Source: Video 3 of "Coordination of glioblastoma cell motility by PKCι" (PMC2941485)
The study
The authors film cultured human glioblastoma cells and compare control cells with cells in which the atypical protein kinase C PKCι is either depleted by shRNA or inhibited by a drug-like peptide, to study what this kinase does in the living cells.

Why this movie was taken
It is the inhibitor part of the study, a second method alongside shRNA. U87MG cells were treated with 20 µM of a myristoylated (cell-permeable) atypical PKC pseudosubstrate peptide, PS-I. Earlier work by the authors found PKCι to be the only atypical PKC in these cells. Single panel, phase contrast, 10× objective, no fluorescent marker; cells were plated sparsely to leave room for migration. One image every 5 min; the total length is given as 17 h in the text but as 20 h through the caption's reference to another movie. When the peptide was added relative to the first frame is not stated. No clock or scale bar.

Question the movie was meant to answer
How do cells treated with the inhibitor behave over many hours, in shape, edge activity, movement and division?

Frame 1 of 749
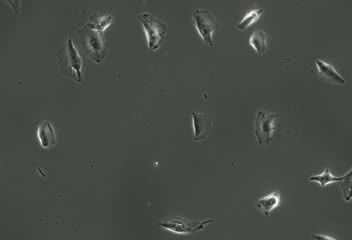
U87MG glioblastoma cells crawl singly by coupling actin assembly to grip and contraction: Rac-driven branched actin pushes out a thin lamellipodium, integrin adhesions anchor it, and Rho-driven myosin pulls in the rear. To travel, a cell must hold one front and one back, and to divide it must loosen its grip and round up. In other cell types, atypical PKCs work with Par6 and Cdc42 to set such polarity. PS-I mimics the segment that folds into the kinase's own substrate site, so it should hold PKCι inactive; the myristate carries it across the membrane. The movie asks what shape, edge activity, movement and division look like under that block.

At this first time point the cells are attached, mostly isolated and varied in shape. Several already look polarised: the cell near the centre spreads a thin, faint sheet on one side, while its opposite edge is straight and thick enough to give a strong phase halo, probably a contracted rear. Others are spindle-shaped, or star-shaped with tapered processes, and a few touch neighbours. No cell is clearly rounded for mitosis. One frame cannot show whether these sheets are advancing, and because the time of peptide addition is unknown, this is not necessarily an untreated baseline.

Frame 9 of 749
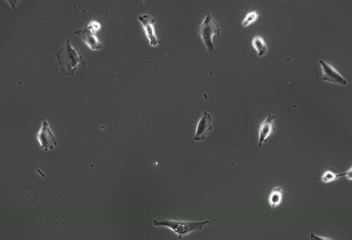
Most of the cells pull in their thin margins together, so contraction is outpacing protrusion and grip across the field. The central cell's faint sheet shrinks instead of advancing, leaving a narrow spindle, and its neighbour narrows the same way. The star-shaped cell draws its arms into a bright, compact body but stays tethered to its partner. The cell below it goes from angular to spindle to nearly round, and several upper cells also thicken, which strengthens their phase halos. The response is uneven: the large cell at upper left keeps a broad sheet while losing its thick tail, and the bottom cell stays stretched.

Such near-synchronous shrinkage is unlikely to be mitosis, and no cell divides. Probably Rac-driven protrusion has weakened, Rho–myosin tension has risen, or adhesions have loosened. Acute peptide action could explain this, but so could a nonspecific effect of the peptide or a medium or temperature change. Whether the cells respread will separate a transient shock from lasting inhibition or toxicity.

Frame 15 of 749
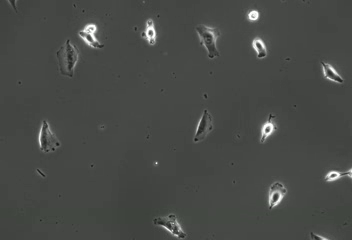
The field as a whole keeps contracting, but a few cells now escape and push out on their own schedule. The nearly round lower cell respreads within two or three images, building a broad, ruffled front opposite a tapered tail. Its rounding was therefore reversible contraction, neither mitosis nor death. The upper central cell likewise turns a pointed end into a wide sheet, and the left-hand cell fans out its base. Actin assembly, adhesion and front–back polarity are thus still available in these cells.

More cells go the opposite way. The bottom cell rapidly withdraws its long arm, the cell right of centre bunches up between thin processes, the upper cell left of centre shortens into a bright, narrow body, and the middle cell of the upper-left trio pulls in beneath its already rounded neighbour. The uppermost right cell becomes a compact ball, which could be early mitosis or loss of adhesion. Dark knobs at several margins are probably ruffles folding back where protrusions fail to grip.

Shared stress therefore remains likely, with unstable protrusion in the cells that escape it; without controls PKCι inhibition cannot be credited.

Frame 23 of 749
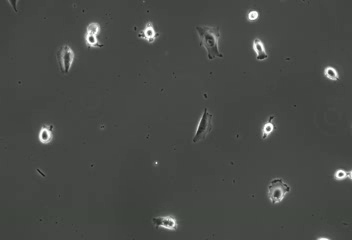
Contraction keeps the upper hand in most cells, and newly made fronts prove short-lived. The left-hand cell first draws in its fan and blunts its tip, then collapses into a bright ball with one stub, all within about two images. The large upper-left cell holds its sheet at first, then abruptly narrows, while the right-hand spindle, the bottom cell and the tethered cell also shorten. Such speed suggests myosin pulling in margins whose adhesions let go, probably with too little Rac-driven actin assembly to resist.

In the upper-left trio, the middle cell rounds up, and the ball above it loses its bright halo at the end and turns grey and granular, about half an hour into the movie. It hardly widens, so leakage through a failing membrane, and hence death, is a real possibility, although flattening would also dim the halo.

The lower cell fails differently: it absorbs its tail and ruffles around most of its edge, so it still protrudes but has lost its single front. That would fit disturbed polarity. The upper central cell stays spread and the central spindle keeps its faint sheet, arguing against uniform detachment.

The continued shrinkage keeps shared stress plausible. The uppermost ball has not divided, so mitosis remains unproven.

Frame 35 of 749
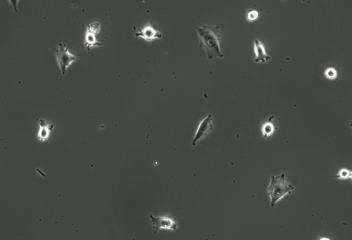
Several contracted cells regrip and push out again, so the last shrinkage was reversible for them and does not look like a steady slide toward detachment. The lower cell replaces its ruffled, all-round edge with a flatter, angular shape. Its corners are drawn out and a straight, bright side runs between them, probably tense cortex spanning a few firm adhesions. The upper-left cell respreads similarly, the left-hand ball regrows short, knobbed extensions from the side that kept its stub, and the bottom cell sends out new prongs. These protrusions point several ways and the bodies barely travel: actin assembly works, but no cell sustains one dominant front. That suits weak polarity under PS-I, though 20 minutes or so is short and untreated cells also pause.

Contraction persists elsewhere. The right-hand oval cell becomes a ball, and the central spindle abruptly pulls in its upper tip and much of its sheet. The uppermost ball remains undivided; early mitosis and poor adhesion both remain possible.

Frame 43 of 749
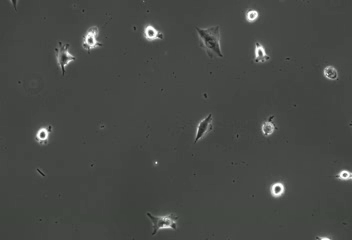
Contraction now appears lethal for two more cells. The right-hand ball abruptly loses its bright halo and turns grey and granular without spreading, and the ball right of centre fades similarly soon afterward, its old process still outside it. Respreading would widen the footprint, so the membranes have probably ruptured, letting cytoplasm leak out and the refractive index fall. The upper member of the upper-left trio, grey since frame 23, now draws together against its neighbour instead of spreading, which suits death there too. That makes toxicity, from PKCι loss or from the peptide itself, a stronger possibility; without a viability dye, death is inferred.

The lower cell gives up its corner anchors and collapses into a smooth ball within one or two images. Its regrip at frame 35 was therefore only temporary; mitotic rounding is possible, but it shows no division. The upper cell left of centre withdraws one arm, leaving a dark piece behind, probably torn-off membrane, and the left-hand ball pulls in again.

The bottom cell lengthens its prongs and the large upper cell stays spread, so grip is not lost everywhere. The uppermost ball remains bright and undivided.

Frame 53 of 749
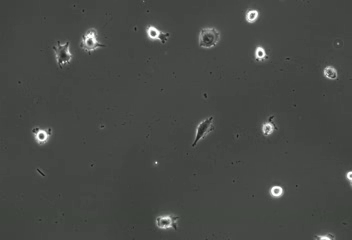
The large upper cell, one of the few that had held its spread, now loses its long axis. It releases one pointed end within an image or so, ruffles along that freed side, then gives up the remaining corner and becomes a flat, nearly round disc fringed with ruffles. It stays thin and wide, so it has lost front–back order more than adhesion, as the lower cell did before it balled up. That repeated sequence, all-round ruffling after the anchors let go, fits scattered Rac activity and weakened polarity, though without controls it cannot be pinned on PKCι.

The bottom cell gives up its long prongs one after another, so its earlier extension did not hold, and the right-edge cell draws in its processes. Two compact cells instead push out short, knobbed extensions without spreading. The central spindle keeps its axis and lengthens its lower tip.

The two grey, granular cells neither move nor respread, which supports death. The lower and uppermost balls remain bright and undivided.

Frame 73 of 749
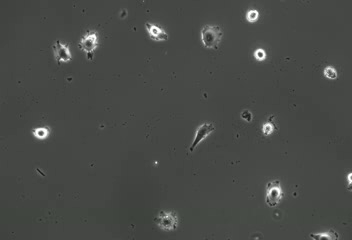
Several surviving cells are rebuilding their edges, but the new actin-driven protrusions spread around the perimeter instead of building one front. The lower ball first puts out a small ruffle below, then a second at the opposite end, and flattens into an oval with a knobbed rim. It does so without dividing, so its rounding was reversible contraction, not mitosis. The bottom cell's prongs give way to a ring of ruffles, and the compact upper cell exchanges its single knobbed stub for extensions at both ends. Radial spreading like this fits Rac activity that is not confined to one side, as expected if PKCι–Par6 polarity is weak, though cells recovering from rounding can also spread this way.

Contraction still undoes gains: the left-hand ball webs out between its knobs, then abruptly pulls in, and the small upper-right cell loses its knobs. The central spindle stays polarised, broadening its upper end as that end retracts and its lower tip creeps forward. The two presumed dead cells remain unchanged, and the uppermost ball remains undivided.

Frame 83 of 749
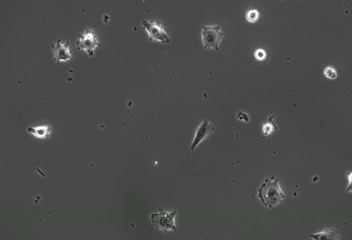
The recovering cells pass from all-round spreading to breaking their own symmetry: firm adhesions gather at a few corners, myosin tightens the edge between them, and actin keeps pushing elsewhere. The lower cell flattens steadily, losing its bright halo as it thins, and widens mainly along one knobbed, ruffling side while its opposite side straightens. The bottom cell turns its ruffled ring into a concave edge between two corners, with ruffles opposite, and the upper disc becomes angular. This weakens my reading of their radial spreading as lost polarity: these cells can still begin a front–back difference under PS-I, though none has yet travelled far.

Other cells gain less. The compact upper cell thins and lengthens at both ends, the left-hand ball extends one blunt, knobbed process, and the central spindle tapers its broad upper end.

The two presumed dead cells have not recovered. The uppermost ball has stayed round for about an hour and a half without dividing, making normal mitosis less likely, though mitotic arrest remains possible.

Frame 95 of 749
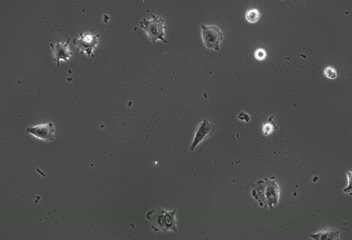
Recovery is going beyond symmetry breaking, and some cells now look organised to crawl. The left-hand ball changes most: over about 20 minutes it loses its bright halo as it flattens, keeps its tapered end anchored, and opens the opposite end into a broad front with knobbed corners. The smooth, bright sides between are probably tense myosin-lined cortex. The lower cell pushes out its ruffled side and, near the end, gives up the corner opposite, leaving a smooth arc; this coupling of front and rear shifts it slightly. The bottom cell likewise extends a ruffled lobe away from its fixed concave edge. Such cells strengthen the case that polarity can form under PS-I, though whether it lasts is untested.

Other spreading remains less directed: the compact upper cell flattens with knobbed extensions around much of its rim, and the two neighbours at upper left stay spiky on several sides. The granular third member of that trio has condensed into a compact, bright ball lying on the right-hand neighbour, probably a dead cell being drawn in or carried. The central spindle barely moves. The two other presumed dead cells do not recover, and the uppermost ball remains undivided, its inside now looking coarser.

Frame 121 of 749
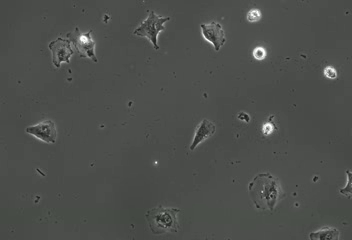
Spreading now dominates in the surviving cells: thin actin sheets advance between existing anchors, and spikes give way to broader margins. The two upper-left neighbours show this best. One fills the gaps between its spikes with a knobbed sheet, while the other draws out a tail and spreads toward its neighbour until their margins nearly meet. The compact upper cell gathers into a few firm corners with taut concave edges, and the upper disc ruffles opposite a contracted, bright arc.

Protrusion is not yet producing much travel. The lower cell and the left-hand cell push their fronts out, but their rears stay put, so they mainly enlarge. The bottom cell spreads into its formerly concave side, so the front–back difference I read at frame 95 was short-lived there. Rear release, rather than actin assembly, may now limit movement.

The uppermost ball abruptly loses its halo and turns granular without dividing, like the two presumed dead cells. Death is likely, though prior mitotic arrest cannot be excluded; the smooth ball below it stays bright.

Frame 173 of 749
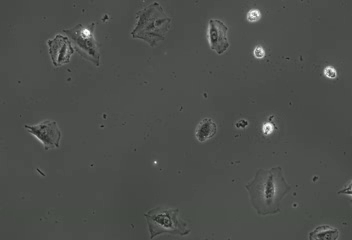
The surviving cells strengthen their hold on the substrate, while another rounded cell probably dies. The compact upper cell flattens over about an hour and a quarter from a thick star into a wide, thin polygon, and the lower cell trades its ruffled rim for smooth margins between pointed corners. This suggests actin sheets are gripping and stabilising instead of folding back. Spreading on several sides still yields little travel; the left-hand cell pushes its front out while its narrowing tail stays anchored.

The central spindle does the opposite: after holding its axis for hours, it abruptly releases its lower tip and becomes an oval with a ruffled rim. Its opposite end barely advances, which weakens my idea that rear release is what limits movement. Losing a lasting front fits weak polarity under PS-I, though untreated cells also repolarise.

Early on, the smooth ball turns granular between one image and the next without dividing. That makes four presumed deaths among isolated cells, and probably five with the ball carried at upper left, all in rounded cells. Well-spread cells survive, so loss of adhesion may precede or accompany death. No cell has divided.

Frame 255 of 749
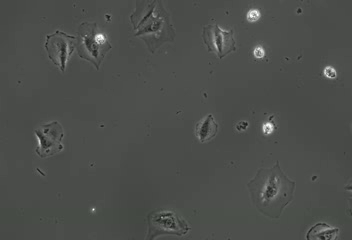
The survivors keep reorganising their fronts and rears over roughly two hours, but mostly in place. The left-hand cell comes nearest to a crawling step: it ruffles on the side away from its tail while the edge beside the tail draws into a tense, bright arc. Only near the end does it release the tail. The centroid shifts slightly, so front and rear can still couple under PS-I, just slowly.

At upper left, the two neighbours touch for most of the interval. Then the right-hand one, which has been spreading outward on its free side, draws in its contacting margin and a gap opens, possibly contact inhibition of locomotion. The bright ball it carries moves with it.

Other cells do not hold one front. The upper disc narrows into a lens with one contracted side, then spreads sheets on both sides. The central cell loses its ruffled rim and regains a spindle-like axis without travelling, so its earlier collapse was reversible.

The four presumed dead cells stay unchanged, and I see no division or new death, which argues against steadily progressing toxicity.

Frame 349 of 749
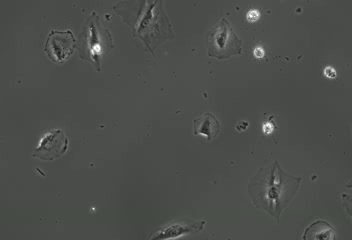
Most surviving cells can still build a front opposite a contracted rear, but over about two hours they turn or dismantle that axis without travelling far. In the left-hand cell, sheets spread around the tense, concave rear until it forms a crescent; the axis then swings, and a broad sheet opens away from the bright rear, with only slight drift. The central cell stays lens-shaped, then late in the interval draws its lower edge into a bright band and fans out opposite. The upper disc does the reverse, pushing a sheet through its formerly contracted notch.

The cell just below the lower one is an exception. It keeps one smooth, ruffle-edged arc ahead of a narrower rear throughout, so a front can persist under PS-I, although its edge creeps forward only slightly.

One upper-left neighbour slowly absorbs its tail and becomes a ruffled disc. The other gathers its body into a thick ridge between thin sheets, as does the lower cell, probably by myosin tension between distant adhesions. Their margins come close again without clear recoil, which weakens contact inhibition.

Short-lived axes elsewhere fit weak polarity under PS-I, but controls are needed. No cell divides, and I see no new death.

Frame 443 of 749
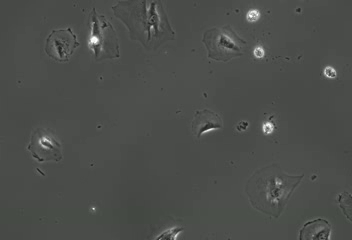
The central cell now keeps one axis for over two hours, so fronts and rears under PS-I are not always short-lived. Its bright rear edge deepens into a tense arc, probably myosin-lined, while a fan stays open opposite; yet the cell creeps only slightly. The cell just below the lower one still holds the same ruffled arc it had in the last interval, and it too advances only a small fraction of its width. Holding polarity is therefore not enough for fast travel here.

Others still remodel in place. The left-hand cell spreads through its former rear and ends with sheet around a central ridge. The upper disc loses its pointed top and swings its body axis sideways. The lower cell gives up its top anchor, leaving a smooth arc opposite a taut side.

At upper left, the neighbours join by a thin bridge for at least half an hour; then it breaks as the right-hand cell withdraws that side and spreads away. This revives contact inhibition, though tension could simply have broken the contact.

The presumed dead cells remain unchanged, and no cell divides.

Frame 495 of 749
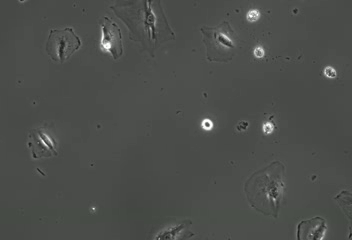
The central cell abruptly gives up the front-rear axis it had held for hours. It keeps its fan for most of the interval, then draws the sheet in, passes through a taut triangle with a thin tail, and becomes a smooth, bright ball within roughly half an hour. Cortical myosin probably overpowers protrusion as adhesions release. Its clean outline differs from the granular, presumed dead cells, so mitotic rounding is a real possibility. Earlier balls here respread or apparently died, however, so only division, respreading or loss of the halo will decide.

The lower cell lets go of its long pointed corner early on and pulls that side into a straight, bright edge, while its opposite sheet holds. It shortens more than it travels. The upper-left cell carrying the bright ball withdraws its upper tip, narrows and shifts slightly away from its neighbour, so rear retraction can still yield small steps under PS-I.

The presumed dead cells stay unchanged, and no cell divides.

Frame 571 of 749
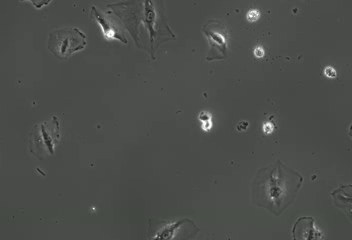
The central cell divides, the first division in this movie, so its rounding at frame 495 was mitotic. It stays a smooth, bright ball for nearly another hour, then pinches into two lobes within one or two images, as an actomyosin ring probably closes between separating chromosomes. The lobes bleb vigorously for roughly 25 minutes before their outlines smooth. Apoptotic blebbing could look similar, but two similar-sized lobes with a narrow waist favour cytokinesis. The upper daughter then darkens as its halo fades, perhaps starting to flatten; both remain side by side. PS-I as used here therefore does not block mitotic entry or furrowing in every cell. The timing also contrasts with the earlier uppermost ball, which stayed round about twice as long and apparently died.

The interphase cells mostly keep remodelling in place. The lower cell spreads through its formerly taut side and forms a new corner there, while the cell carrying the bright ball withdraws its broad sheet and becomes a spindle. The upper disc abruptly narrows late on, drawing in both flanks. Meanwhile a cell entering at the upper-left edge pushes a ruffled front into the field. The presumed dead cells stay unchanged.

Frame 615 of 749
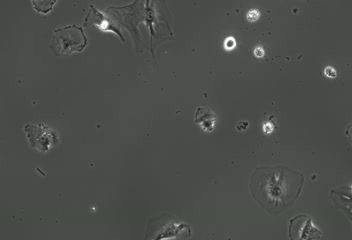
The two daughters respread out of step. The upper one regains adhesion first, flattening into a ruffled fan within about 10 minutes. Its sister stays a bright ball beside it for most of the next hour, then loses its halo and gains a dark, knobbed lower rim. That resembles the first daughter's early flattening, so delayed spreading is likelier than death, but its granular look leaves this open. The upper daughter's recovery strengthens the case that the earlier split was division, not apoptotic blebbing.

The upper disc's narrowing at frame 571 now looks like the start of rounding: it becomes a spindle, then a smooth, bright ball, within roughly 20 minutes. It stays round, probably in mitosis, though undivided.

The left-hand cell draws its sheets into a compact, granular body with knobbed ruffles, and the lower cell trades its corners for a smooth disc. At upper left, the ball-carrying cell opens a sheet toward its left neighbour until they nearly touch. Protrusion therefore persists under PS-I, still with little travel.

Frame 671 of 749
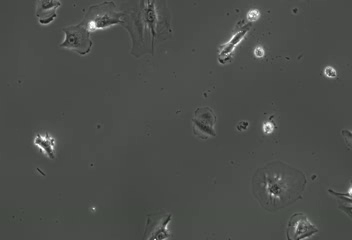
The rounded upper disc completes a second division, so its narrowing and rounding were mitotic. It stays a smooth ball for about the first half hour of the interval, then splits into two bright lobes. The lower daughter starts flattening first, then both elongate away from a narrow bright waist, probably a midbody bridge still linking them. Two successful divisions make a general mitotic block under PS-I unlikely.

The earlier division's late sister also survives: it loses its granular look and flattens within about half an hour. The pair stay pressed together along a dark diagonal ridge, re-adhering without dispersing.

At upper left, the left neighbour draws its rear into a tense, concave arc while its ruffled side advances, making a small crawling step. It meets the ball-carrying cell, and they stay together without recoil, again weakening contact inhibition. The newcomer above it crawls more convincingly, carrying its body into the field behind one steady, ruffled front that advances by almost half a cell length. Sustained migration is thus possible under PS-I.

Contraction still breaks through: the left-hand cell, ridged for an hour or so, abruptly collapses into a bright, spiky remnant. Earlier cells recovered from this state, so I cannot yet call it death.

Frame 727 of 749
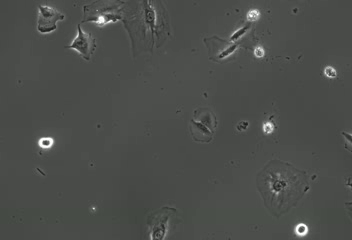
The left-hand cell was rounding, not dying. Its spiky remnant at frame 671 smooths into a bright ball within about half an hour, stays round for nearly an hour, then lengthens into an oval. Mitotic entry, with spindle elongation now probably stretching the cell, fits best, but no furrow is visible. The cell just below the large flat one also draws its sheet into a smooth ball over about 45 minutes, so it too may be entering mitosis under PS-I.

The newest daughters flatten quickly: each keeps a slim, ridged body while thin sheets open around it, widest on the lower daughter's outer side. They still meet at a narrow waist, so abscission cannot be confirmed. The older pair thins further without dispersing.

At upper left, the left neighbour parts from the ball-carrying cell after a long contact, leaving a tapered process pointing back at it while ruffling on its opposite flank. This late separation qualifies my earlier reading against contact inhibition, although simple loss of adhesion also fits.

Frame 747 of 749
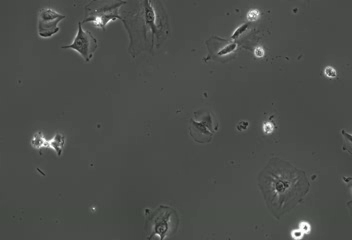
Two more cells divide, the third and fourth divisions seen here, confirming that both late balls were mitotic. In the left-hand oval, an actomyosin ring probably constricts the middle: a waist appears, and within about 5 minutes it separates two blebbing lobes. Over the next quarter hour the daughters lose their halos and put out knobbed extensions, still joined by a bright bridge. The cell below the large flat one goes from round to oval to two lobes in about 10 minutes; its daughters stay bright, round and touching. Furrowing and early re-adhesion therefore work under PS-I.

All four divisions came late. Recovery from early stress or fading peptide could explain that, as could chance.

Most interphase cells still protrude without much travel: the left neighbour at upper left ruffles one flank but keeps its tapered anchors, and the large flat cell holds its place. The newcomer at the upper-left corner is the exception; it keeps its ruffled front and is still edging forward, so crawling is not abolished. The presumed dead cells are unchanged. Weak, unstable polarity remains a plausible reading of PKCι inhibition for the others, but it needs control cells.

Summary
U87MG cells crawl by coupling Rac-driven actin protrusion, integrin grip and Rho–myosin contraction, and they loosen grip to divide. The file repeats about 200 distinct images, so at 5 min each it covers nearly 17 h.

Most cells pulled in within half an hour (frames 1–23) while a few respread, and total spread area fell by about a third by 1¼ h. Four isolated rounded cells turned granular between about 50 min and 2¾ h (frames 39–125) and never recovered, probably dead; a fifth, in the upper-left trio, probably died at about 30 min (frame 23). From about 1.5 h the survivors regained adhesion, first ruffling all round, then forming corners, taut edges and broad sheets, and spread area was back to its start by frame 121. For roughly the next 8 h they remodelled, mostly in place. Fronts usually turned or collapsed, but the central cell kept one axis for over two hours (frame 443), and the cell below the large flat one kept a slow arc-shaped front for much longer (frames 255–615).

The central cell rounded at about 11 h (frame 491) and divided at about 12 h (frame 541). Three more divisions followed at about 14 h and 16 h (frames 641, 735 and 739). Early daughters flattened but stayed together; the last were still re-adhering.

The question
Partly. Shape alternated between compact bodies and broad, thin sheets. Edges stayed active, with ruffles, knobs and repeated retraction, so actin assembly persisted (frames 53–121). Movement was slight in most cells, though one entering late at upper left crawled steadily behind a single front (frames 525–747). Division remained possible, and rounding to furrow took about 50–70 min.

The authors' GFP-shRNA control movie (Additional file 2) looks different: no early wave of rounding, five divisions in the first 4 h, and about twice the movement (median over 3 h roughly 0.4 of a cell diameter, against 0.2 under PS-I). Their PKCι-shRNA movie (Additional file 3) shares the early rounding and slow movement, and I saw no division there before about 8 h. This supports PKCι involvement. It does not prove it: I compared single movies with few trackable cells, and the control received no scrambled peptide.

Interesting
1. Deaths came early and divisions late. PKCι loss fits the delay, since the PKCι-shRNA movie shows a similar one. Peptide toxicity could explain the deaths: in neurons, the related peptide ZIP can act by its charge alone, without its kinase target (PMC10690331). I am confident of the order, less of the cause. Test with re-dosing, washout, scrambled myristoylated peptide, a viability dye and cell-cycle reporters.

2. Several survivors became far broader than at the start (lower and upper cells, frames 121, 495 and 747), with ridged bodies, yet barely travelled. Strong adhesion or poorly directed Rac may trap them; in other cells, the Par3–Par6–aPKC complex recruits Tiam to activate Rac at the front (PMC10457011). The spreading is clear; the mechanism is a guess. Test with paxillin turnover, Rac/RhoA biosensors, traction force and PKCι rescue.

3. The bright ball carried by an upper-left cell can be followed back to the upper member of the original trio. That cell rounded by frame 9, turned granular at frame 23, and condensed on its neighbour by frame 95. I am fairly sure of its origin, and think it dead, but cannot say whether it is stuck on or engulfed. Test with mixed membrane labels, confocal imaging and a lysosomal marker.

